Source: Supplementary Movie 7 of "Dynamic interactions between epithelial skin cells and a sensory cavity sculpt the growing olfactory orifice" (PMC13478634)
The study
The authors use live imaging, laser ablation, drugs and tissue-specific genetic perturbations in zebrafish embryos to study how the olfactory orifice (future nostril), a hole in the skin, enlarges and takes shape above a cavity at the centre of a rosette of olfactory placode cells.

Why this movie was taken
It is part of the work on actomyosin mechanics. A living, anaesthetised, otherwise untreated Tg(actb2:myl12.1-eGFP) embryo is filmed at 32 hours post-fertilization, shortly after the orifice opens. The only signal, shown in grey, is GFP-tagged non-muscle myosin II. The bright ring is the multicellular actomyosin ring in the placodal cells lining the upper cavity. A pulsed 790 nm femtosecond laser cuts the right part of the ring at 't5' (whether this means frame 5 or 5 s is not stated). Single panel, dorsal view, one z-section, after a title card. A clock in seconds is printed at top left, reading 34 sec in the last frame; the methods give about 2 s per frame. Scale bar 10 µm according to the legend.

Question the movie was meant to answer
How, if at all, do the myosin ring and its surroundings respond to a local laser cut?

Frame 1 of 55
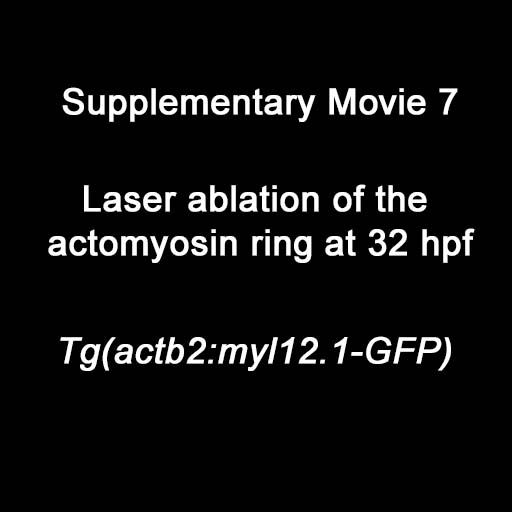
The zebrafish olfactory placode at 32 hours is a rosette of neural cells whose apical ends gather around a small cavity, covered by skin that has just opened to form the orifice, the future nostril. In the placodal cells lining the upper cavity, non-muscle myosin II forms a ring that runs from cell to cell. Myosin II motors pull on antiparallel actin filaments, and in other epithelia such cables are anchored at adherens junctions, so that each cell's contraction adds to a tension carried around the whole ring. That tension could draw the rim inward, resist the opening's growth, or pull on the overlying skin; which applies here is not yet shown. Myl12.1-GFP labels the regulatory light chain, so it reports where myosin II accumulates, not how hard it pulls.

The cut tests force directly. If the ring is under tension, its severed ends should spring apart within seconds, fast at first and then slowing as viscous drag and neighbouring tissue absorb the released stress. A slack ring would merely show a gap, and bleaching alone could mimic a gap without any movement of the ends.

This frame is only the title card, so the ring's starting state cannot yet be judged.

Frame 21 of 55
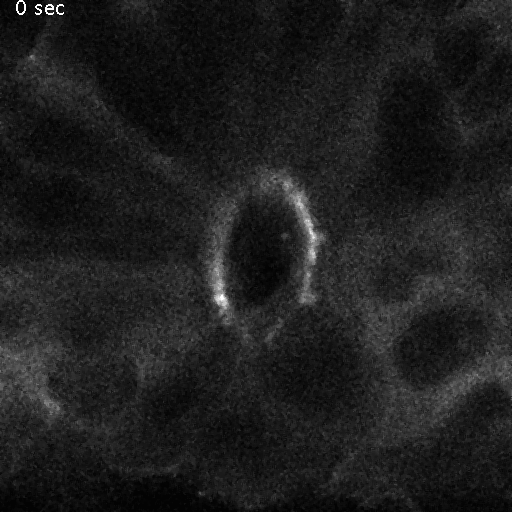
Before the cut, the placodal cells lining the cavity concentrate myosin II along the edge facing the lumen, far above the diffuse signal in the cells around it. The cable follows a smooth curve past many cells, as expected if they pull together, though a smooth outline does not prove tension. Myosin is uneven: it is dense along the right side, where the laser will cut, and at a spot on the lower left, but faint at the upper left and lower tip. Those parts may hold less myosin, or may dip out of this single optical section, so the ring need not be broken there.

The opening is a clear oval. A ring with uniform tension and even surroundings would tend to round up, so contractility probably varies around the rim, or neighbouring tissue pulls or resists more along one axis. A small spur on the right side may mark a cell junction meeting the cable. At 0 s this is the baseline.

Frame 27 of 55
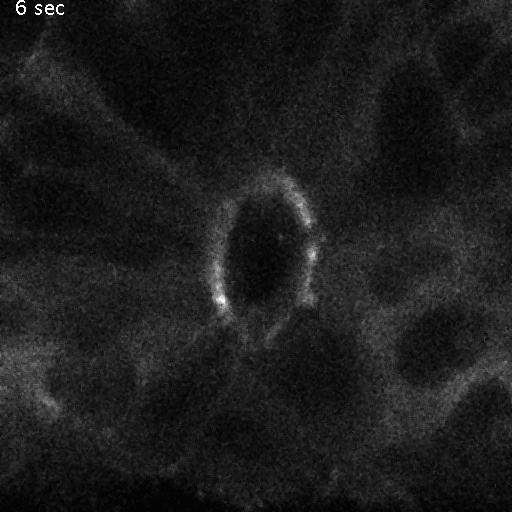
The laser has now broken the myosin cable in the placodal cells on the right side of the ring. The cable is continuous through 4 s on the clock, then interrupted at 5 s, close to the spur, and still interrupted at 6 s. This places "t5" at the clock's 5.

So far the severed ends have barely moved. The myosin-rich patch just below the cut was there beforehand and keeps nearly the same position, a faint trace of the spur remains beside the gap, and the opening is still a similar oval. The gap therefore mostly marks where signal was destroyed or bleached, and is not yet evidence of released tension. If the ring is taut, recoil should show in the next frames; if not, adhesion to neighbouring cells or a partial cut could be holding the ends.

The uncut side shows no clear myosin change. The clock advances one unit per frame, although the methods give about 2 s, so true speeds may be half those read from it.

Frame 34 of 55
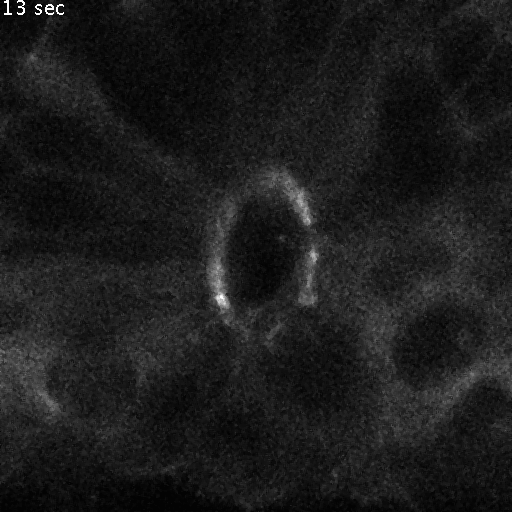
The placodal ring is now giving way slowly at the cut: over these 7 s on the clock (about twice that if frames are 2 s apart) the gap widens by roughly a tenth. The upper stump draws back and the myosin-rich patch below moves away from it, each by more than the cable wobbled before the cut. This suggests the cable carried some tension and that drag, adhesion to neighbouring cells or the underlying rosette slows its release. The parting is gradual rather than a sudden spring; in the fly salivary gland placode a cut myosin cable retracts rapidly (PMC3562440). An incomplete cut, or myosin intact just above or below this optical section, could also restrain the ends.

The oval opening and the uncut side keep their shape, so the movement stays local. The gap stays dark and loses its faint bridging trace, so myosin has not visibly returned. Darkness alone does not separate severing from bleaching, because in fly epidermis bleached myosin recovers on both second and minute scales (PMC10022687), but an intact, merely bleached cable would not be expected to part.

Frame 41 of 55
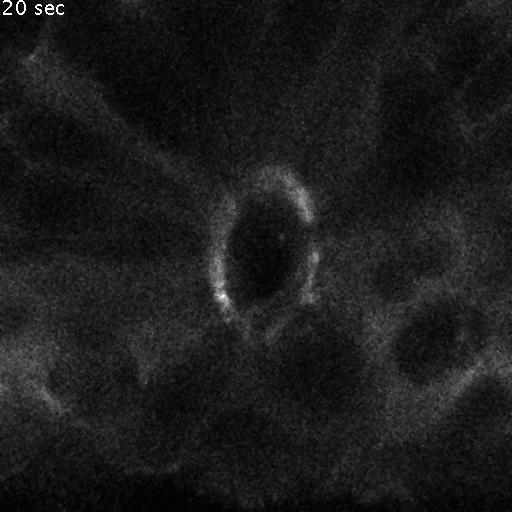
The severed cable keeps opening 15 s after the cut on the clock, perhaps 30 s in real time: the gap is now about a third wider than just after the cut. Both ends contribute, the upper stump drawing back toward the top of the ring and the myosin patch sliding the other way along the rim, after allowing for a small drift of the whole tissue. The top of the ring and the far end of the lower segment hardly move relative to the uncut side, so the stumps shorten locally, as expected if tension near the cut is released while junctions farther away hold. The rim near the cut also moves slightly outward, widening the lumen there by a few per cent, although its oval outline persists. Adhesion to neighbouring placodal cells and the remaining cortex probably carry the rest of the load.

Myosin has not visibly refilled the gap, and the uncut side shows no clear recruitment. The segment below the cut looks somewhat thinner and dimmer, which could be myosin loss, bleaching or a small tilt out of the section.

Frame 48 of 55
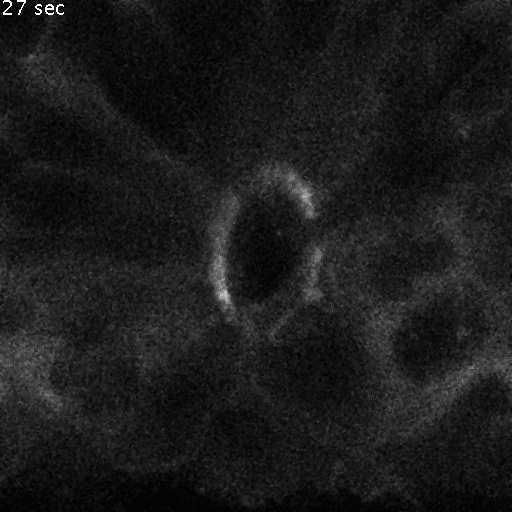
The opening of the cable slows. At 22 s after the cut on the clock, perhaps 44 s in real time, the gap is about two-fifths wider than just after the cut and only slightly wider than at 20 s. This slowing fits a limited tension relaxing against drag, adhesion and the remaining cortex. The whole ring also drifts a few pixels with its tissue, but the separation of the ends remains once that shared drift is removed. The placodal cells keep the lumen oval.

Myosin still has not refilled the gap, where the signal has sunk to about that of the neighbouring cells. Together with the parting of the ends, this makes real severing more likely than bleaching alone. The segment below the cut dims further. The densest spot on the uncut side weakens too while the flank above it barely fades, so uniform bleaching does not explain the pattern; a slight focus change or tilt probably contributes, and some myosin loss beside the wound remains possible. No repair or compensating recruitment is visible.

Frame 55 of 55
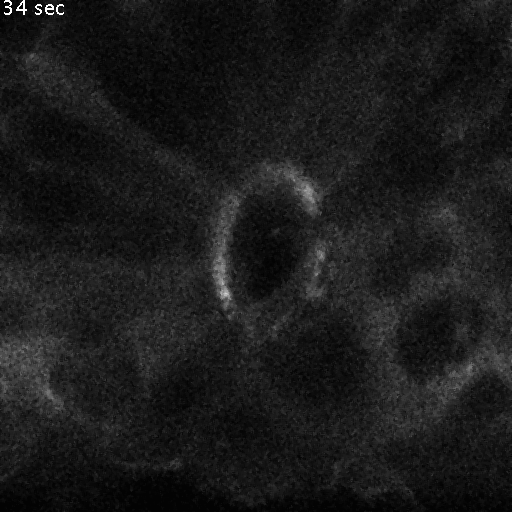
The placodal ring ends the movie open on the right, its ends still parting but very slowly. At 29 s after the cut on the clock, perhaps 58 s in real time, the gap is nearly half again as wide as just after the cut, with little of that added in these last 7 s. The rim on the cut side also sits slightly farther from the uncut side, so the lumen is a few per cent wider but still oval. Myosin has not bridged the gap, unlike the salivary gland cable in flies, which is very quickly repaired after ablation (PMC3562440).

The segment below the cut looks beaded, but parts of the uncut side also dim, so I would not call it disassembly. No wound-induced recruitment appears.

Overall, this stretch probably carried modest tension, released locally and slowly against adhesion and the rosette beneath. The movement of myosin landmarks on both sides makes erosion of the cut edges an incomplete explanation. One cut in one optical section cannot give a tension value, nor exclude a partial cut or movement out of focus, and says little about the ring's slower role in shaping the orifice.

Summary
At 32 hpf, placodal cells lining the upper olfactory cavity concentrate myosin II along their lumen-facing edges, forming a ring of cables that probably contracts across many cells. Before the cut (0–4 s on the clock), the ring is oval, steady and unevenly loaded with myosin. At 5 s the laser interrupts the right side. The first post-cut frames show mainly lost signal, with the ends barely displaced.

The ends then draw apart. After allowing for tissue drift, the gap is about a third wider by 20 s and nearly half again as wide by 34 s, with most of the widening done by about 24 s. The upper stump and the myosin patch below the cut both move, by similar amounts, while the top of the ring and the far end of the lower segment hardly shift. The lumen remains oval but widens by a few per cent. Myosin neither refills the gap nor clearly accumulates elsewhere. Real times may be twice those on the clock.

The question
The movie answers this partly. The ring responds locally: a gap appears at once (frames 25–26), its ends retract over the following seconds (27 to about 45), then the parting slows (45–55). The surroundings show no obvious collapse or myosin recruitment.

The decelerating separation fits modest tension released against viscous drag and adhesion, and argues that the cable was severed rather than only bleached. The legend calls the recoil immediate; here it begins soon after the cut but is mostly gradual. Movement of myosin landmarks on both sides means that edge erosion alone is unlikely, though it may add to the gap. A partial cut and movement out of the single section remain possible. One embryo, with only 4 s of its own baseline and no uncut control, cannot give a tension value.

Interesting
First, both cut ends shift outward, away from the uncut side, beyond the general drift, so the opening widens slightly. Surrounding cells may pull on the rim, or the ring may have been holding it in. The shift is measurable but small, and my confidence in its cause is low; a membrane or junction marker with tissue tracking, plus radial cuts outside the ring, would test it.

Second, myosin is uneven around a stably oval rim, dense on the flanks and faint at the lower tip. Tension may differ by position and help set the shape. The unevenness is clear in this section, but tilt could contribute. Z-stacks and cuts at several positions and along both axes would test it.

Third, no repair or compensating recruitment appears within 29 s of the cut on the clock, whereas a comparable cable in the fly salivary gland is very quickly repaired (PMC3562440). Myosin may turn over slowly, or the placodal cells may respond over minutes. I am fairly sure of the absence here, not of its cause. Longer imaging, low-power bleaching as a control and an actin reporter would separate damage, bleaching and slow repair.

